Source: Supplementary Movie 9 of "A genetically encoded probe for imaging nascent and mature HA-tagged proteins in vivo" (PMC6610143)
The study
The authors build an antibody fragment (scFv) meant to bind the short HA peptide tag inside living cells, fuse it to fluorescent proteins, and test what it can be used to image in cell lines, neurons and zebrafish embryos.

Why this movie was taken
It is a drug test in living rat primary cortical neurons, transfected 4-12 h before imaging with the GFP-fused probe (FB-GFP) and a reporter, smHA-KDM5B-MS2, encoding the nuclear protein KDM5B with a tag of 10 HA epitopes at its N-terminus. The single greyscale panel shows FB-GFP fluorescence, bound or unbound; mRNA is not labelled separately. The translation inhibitor puromycin (0.1 mg/mL) was added at 3 min 20 s, right before frame 6. Widefield inclined-illumination imaging, 13 z-planes 0.5 µm apart per time point; how the planes were combined for the movie is not stated. One frame every 40 s, 14 min in total; clock printed as h:min:s. Scale bar 10 µm; field about 34 µm wide.

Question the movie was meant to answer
Does the distribution of FB-GFP signal in the neuron change after puromycin is added, and if so, where and how soon?

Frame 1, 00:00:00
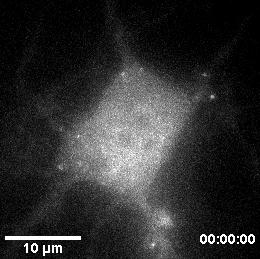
This is a cortical neuron's cell body with several processes leaving it, in which ribosomes should be translating smHA-KDM5B. The ten HA epitopes sit at the N-terminus, so they emerge first from each ribosome, and FB-GFP can bind them while the rest of the long KDM5B chain is still being made. An mRNA carrying several ribosomes would therefore gather many probes into one spot, whereas finished KDM5B should carry bound probe into the nucleus. Puromycin enters the ribosome's A site, joins the growing chain and releases it early, so translation-dependent spots should disperse, while aggregates or vesicles holding probe should persist.

Before the drug, most FB-GFP is spread through the soma and faintly into the processes, consistent with free probe plus probe on mobile HA protein; fluorescence alone cannot separate them. The soma is brightest toward the base of the lower process, but no clear nuclear boundary shows, so nuclear KDM5B cannot be judged; cell thickness may contribute. A few compact spots stand out: near the base of the upper process, beside the process on the right, at the soma's left side and in the lower process. These are probably translating polysomes, but without an mRNA label that remains a guess until puromycin tests it.

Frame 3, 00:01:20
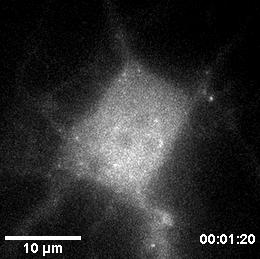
Before puromycin, the neuron holds a steady pool of FB-GFP plus a small set of spots. Some spots barely move: those beside the right-hand process and in the lower process remain within about 0.3 µm over 80 s, suggesting particles tethered or confined there. Large polysomes would fit, since at the 3 to 13 amino acids per second reported for single mRNAs a ribosome needs minutes to finish tagged KDM5B, over 1,800 residues long in a similar reporter [PMC6816579], but a stable aggregate or vesicle would look the same.

Inside the soma, some spots differ from frame to frame: one at its upper-left edge shows only at 40 s, and one on its right side only at 1:20. Another, near the soma's right edge, is faint but present at all three times within about half a micrometre. Mobile particles could move far enough between frames to be lost, and dim ones may fade into the diffuse probe, so one spot's loss cannot count as a drug effect.

A small dimmer patch persists in the mid-soma, possibly a nucleolus excluding probe, though the nuclear outline remains unclear.

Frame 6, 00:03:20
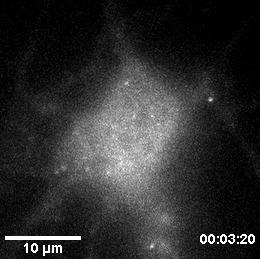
Translation-like spots remain in the first frame after puromycin was added, and the two best-isolated ones, beside the right-hand process and in the lower process, are still at full brightness, so the drug has not yet visibly touched them. In the 80 s before it, the neuron kept its steady probe pool, and spots at the soma's apex, on its left side and along the right-hand process held nearly the same positions, suggesting slowed or tethered particles.

At 3:20 those three are no longer distinguishable, nor is the one near the soma's right edge, yet one in the upper soma, first clear at 2:40, and a pair at the lower-left edge remain, and another near the soma's lower edge becomes newly prominent. Puromycin may have begun releasing nascent chains from some polysomes, but it must first enter the cell. The soma's interior dims by about 10% while its rim brightens, and the patch in the lower process fades, pointing to a focus shift during drug addition that could hide some spots and expose others. The diffuse dimming is therefore not evidence of probe loss, and the surviving spots could be polysomes not yet dissolved or puromycin-resistant aggregates.

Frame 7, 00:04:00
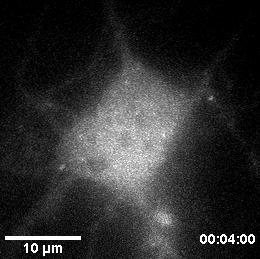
Puromycin is probably now releasing nascent HA-KDM5B chains from ribosomes: 40 s after the first drug frame, the neuron's spots are fewer and several of the survivors are weaker. The spot beside the right-hand process has lost about 40% of its brightness without moving, and the long-confined spot in the lower process is reduced to a faint remnant at its old site. The upper-soma spot has weakened too, the one near the soma's lower edge is gone, and only one of the lower-left pair remains. Partial dimming in place fits a polysome shedding probe-bearing chains one ribosome at a time better than it fits a particle moving away.

The soma and processes have regained most of their sharpness, so blur no longer explains these losses, and the spots missing from the apex and along the right-hand process have not clearly returned. A changed focal depth could still hide some: the spot near the soma's right edge, present before the drug but hidden at 3:20, is visible again in nearly the same place, so it was probably a polysome not yet disrupted.

The diffuse pool and the patch in the lower process look brighter than at 3:20, more likely from recovered focus than from released chains, which should add little to so large a pool.

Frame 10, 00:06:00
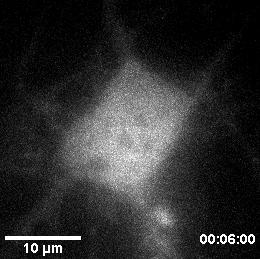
Puromycin has now probably stripped nascent HA-KDM5B from nearly all of the neuron's detectable polysomes. By 4:40, 80 s after the drug, the spot beside the right-hand process has fallen to roughly a tenth of its starting brightness, the one at the soma's right edge is gone and the one at the lower-left edge leaves only a faint remnant; none is distinguishable by 6:00. The spot beside the right-hand process had been confined there since the start, so its loss weakens the idea that it was a stable aggregate. Each released chain should carry at most ten probes and diffuse quickly, too dim and mobile to show as a spot. In other cells, spots from a comparable nascent-chain reporter fade within minutes of puromycin as the released chains diffuse away [PMC7490010].

The soma keeps its diffuse FB-GFP, which argues against general probe loss; the frames' overall brightness is so constant that it may have been equalised, so bleaching cannot be judged from it. The soma's edge and the processes are about as well defined at 5:20 and 6:00 as at 4:00, so focus does not readily explain the missing spots.

The broad patch in the lower process persists, so it is probably probe filling a thicker region or held in a translation-independent structure. Nuclear accumulation still cannot be judged.

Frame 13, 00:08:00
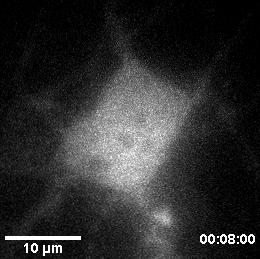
Translation of the reporter appears to stay shut down: no new FB-GFP spots form in the soma or processes between 6:00 and 8:00, up to 4 min 40 s after puromycin. With the drug still present, any ribosome that restarts on the mRNA should lose its chain again before enough HA epitopes gather to make a spot. At 8:00 the cell is sharper than in any earlier frame since the drug, and its upper and upper-right processes stand out about as well as before it, yet no spots reappear along them, which further weakens the focus explanation. The mRNAs may still be in place, but without a label they cannot be seen.

The diffuse pool holds nearly steady, so the neuron keeps its probe and shows no gross change in shape. The patch in the lower process also persists, strengthening the view that it does not depend on ongoing translation. Small dim areas in the mid-soma and near its lower-left edge remain, probably nucleoli or organelles that exclude probe; the nucleus is still not outlined.

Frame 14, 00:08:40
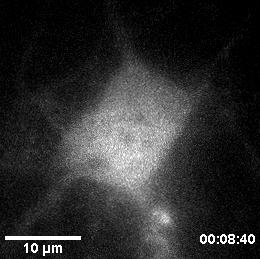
The reporter's translation still shows no sign of recovery 5 min 20 s after puromycin: no compact FB-GFP spot returns in the soma or along the processes. This fits ribosomes continuing to lose their nascent chains while the drug is present.

The diffuse probe looks slightly rearranged, with the soma's apex dimmer and its lower and left parts relatively brighter. A short stretch of the upper-right process and the lower process also stand out a little more. Such a change across the whole cell within 40 s is more likely a small shift in focus or cell position than directed probe transport, and it does not show KDM5B entering the nucleus.

The patch in the lower process persists and looks somewhat more compact, but it stays in the same place, so it is not a newly formed polysome. The two small dim areas in the mid-soma also remain, as expected for stable structures that exclude probe, possibly nucleoli.

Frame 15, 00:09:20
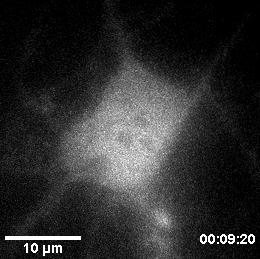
The reporter's translation remains undetectable 6 min after puromycin: the soma and processes still hold only diffuse FB-GFP, with no compact spot returning. The upper-right process now shows as a thin continuous strand, and the short stretch that stood out at 8:40 has faded back into it, so that was probably not a new polysome.

The soma's probe is more even again, with the apex and upper part no longer so dim relative to the base. This quick reversal supports a small focus or position shift at 8:40 rather than directed movement of probe or KDM5B.

Dim areas can still be made out in the mid-soma, without a nuclear outline around them. If they are nucleoli, the surrounding nucleoplasm must hold nearly as much probe as the cytoplasm. That is plausible, because free FB-GFP is probably small enough to pass through nuclear pores, and a related GFP-fused probe against FLAG spreads evenly through cells that lack its tag [PMC8893316], but vesicles or other organelles could look the same. The lower-process patch persists, again behaving as a translation-independent structure.

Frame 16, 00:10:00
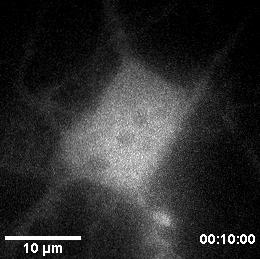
The reporter's translation stays undetectable 6 min 40 s after puromycin: no compact FB-GFP spot has returned in the soma or along any process. The soma's interior dims by about 5% while its rim and surroundings brighten slightly, the same pattern as at 3:20, so this is most likely a focus shift rather than probe loss. The neuron therefore still holds probe that could mark new HA chains if enough gathered on one mRNA, and the missing spots point to too few nascent chains rather than too little probe.

Two roundish dim areas about 1.5 to 2 µm across stand out in the mid-soma and between it and the base of the upper-right process, while another beside the mid-soma one blends into its surroundings. Their size and position would suit nucleoli, but with no nuclear rim visible this remains a guess, and the focus shift could itself alter how clearly they show.

The lower-process patch stays in place, still unaffected by the drug.

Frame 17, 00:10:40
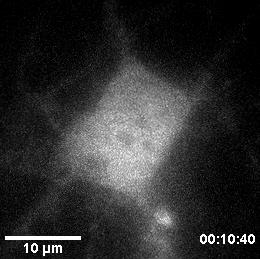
The reporter's translation remains undetectable 7 min 20 s after puromycin: no compact FB-GFP spot has returned in the soma or the processes. The soma's interior has regained the brightness it lost at 10:00, confirming that the probe had not gone. This still fits ribosomes losing any new HA chain before enough epitopes gather on one mRNA.

The dim area in the mid-soma stays in place, and the one beside it can be made out again. Contrast this weak wavers with focus and noise, so its return means only that the structure was there all along. Nucleoli remain a reasonable guess, but no nuclear rim shows.

The upper-right process fades while the lower-process patch looks brighter and tighter, as it did at 8:40. Opposite changes in two parts of the cell fit a small focus or position shift better than probe moving into the patch, which stays in the same place.

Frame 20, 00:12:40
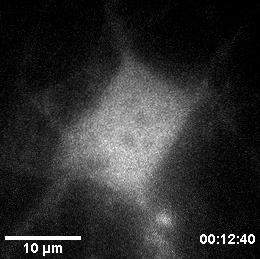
The reporter's translation is still undetectable 9 min 20 s after puromycin: across three more time points, no compact FB-GFP spot returns in the soma or processes. The upper-right process sharpens into a thin strand at 11:20, fades at 12:00 and partly returns at 12:40, yet no spot appears on it even when it is clearest. A polysome in that process should have been visible then, so continued loss of nascent chains remains the better explanation than poor focus.

The soma keeps its diffuse probe, perhaps 1 to 2% dimmer at 12:40, a change too small to separate bleaching from focus. The mid-soma dim area and its fainter neighbours keep their places with no consistent change in contrast, as expected for stable probe-excluding structures.

The lower-process patch spreads, tightens and dims slightly without leaving its position. More than 9 min in puromycin has not dissolved it, so it probably holds probe independently of ribosomes, in a local swelling or an aggregate.

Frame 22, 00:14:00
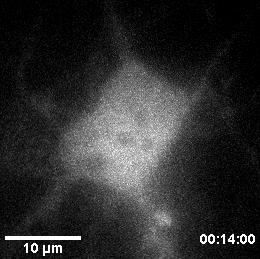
The reporter's translation stays undetectable to the end of the movie, 10 min 40 s after puromycin: no compact FB-GFP spot returns in the soma or processes at 13:20 or 14:00, even though the upper-right process stands out at 13:20 as clearly as it ever did before the drug. The neuron still holds plenty of diffuse probe and keeps its shape, so neither probe shortage nor gross cell damage readily explains the lost spots. The change was therefore early and lasting: most spots went within about 80 s of the drug, as expected if they were polysomes shedding nascent HA chains. Without an mRNA label or a mock addition, this remains strong inference rather than proof.

The dim areas in the mid-soma and near its lower-left edge are still in place, and the diffuse probe shows no further rearrangement. They remain stable probe-excluding structures of unknown identity, and nuclear KDM5B could never be judged. The lower-process patch outlasts the drug, consistent with a ribosome-independent store of probe.

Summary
In this neuron, ribosomes translating smHA-KDM5B expose the ten N-terminal HA epitopes early, so one mRNA carrying several ribosomes should gather enough FB-GFP to stand out from the diffuse probe. From 0:00 to 2:40 the soma and processes held a steady diffuse pool plus roughly ten compact spots, several barely moving. Puromycin, which joins nascent chains and releases them from ribosomes, was added just before the 3:20 frame. That frame was out of focus: some spots could not be seen, others came into view, and the two best-isolated ones were still at full brightness. At 4:00, with most of the sharpness back, the spot beside the right-hand process had lost about 40% of its brightness and the one in the lower process was a faint remnant. By 4:40 nearly all were lost or barely detectable, and none clearly returned by 14:00. The neuron kept its shape, its diffuse FB-GFP and a broad patch in the lower process. The likeliest account is that polysomes shed their probe-bearing chains and translation of the reporter stayed blocked.

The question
Yes: FB-GFP changes from diffuse signal plus spots to almost purely diffuse signal, in both soma and processes. Clear loss begins between 3:20 and 4:00 and is nearly complete by 4:40, about 80 s after puromycin. The 0:00 to 2:40 frames show the spots, 4:00 shows fewer and dimmer ones, and 4:40 to 14:00 show lasting absence. The diffuse pool and lower-process patch show no clear drug response, though the frames' brightness may have been equalised, which would hide slow bleaching.

The movie answers where and how soon clearly for this neuron, but the cause only partly: blur at 3:20 obscures the exact onset, and there is no mRNA label or mock addition. The paper's other movies help. An untreated dendrite (Movie 8) keeps its spots for 23 min, so imaging alone need not remove them. In a U2OS cell with labelled mRNA (Movie 4), puromycin blurs the frame of addition, the spots reappear 10 s later, and FB-GFP spots then vanish within about 70 s while mRNA spots remain. Nuclear signal could not be judged.

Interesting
1. Some spots barely moved before they vanished: those beside the right-hand process and in the lower process stayed within about 0.5 µm from 0:00 to 4:00. The mRNAs may be anchored while translated. The confinement is fairly sure, the anchoring a guess. Label the MS2 stem-loops with coat protein, image faster, and disrupt actin or microtubules.

2. The lower-process patch, about 2 µm wide, survived over 10 min of puromycin. It could be a thicker region filled with probe, or an aggregate of probe or finished HA protein. Its persistence is sure, its nature unknown. Compare it with a soluble red volume marker, cells lacking the HA reporter, and photobleaching recovery.

3. No nucleus stood out, though KDM5B is nuclear, and three dim areas, each 1.4 to 1.7 µm across and within about 3.5 µm of the central one, kept their places in the mid-soma. Finished HA-KDM5B may be scarce this early, with free probe dominating on both sides of the nuclear envelope, and the dim areas may be nucleoli of one nucleus. Confidence is low to moderate. Add DNA and nucleolar markers and follow the cells for longer without drug.

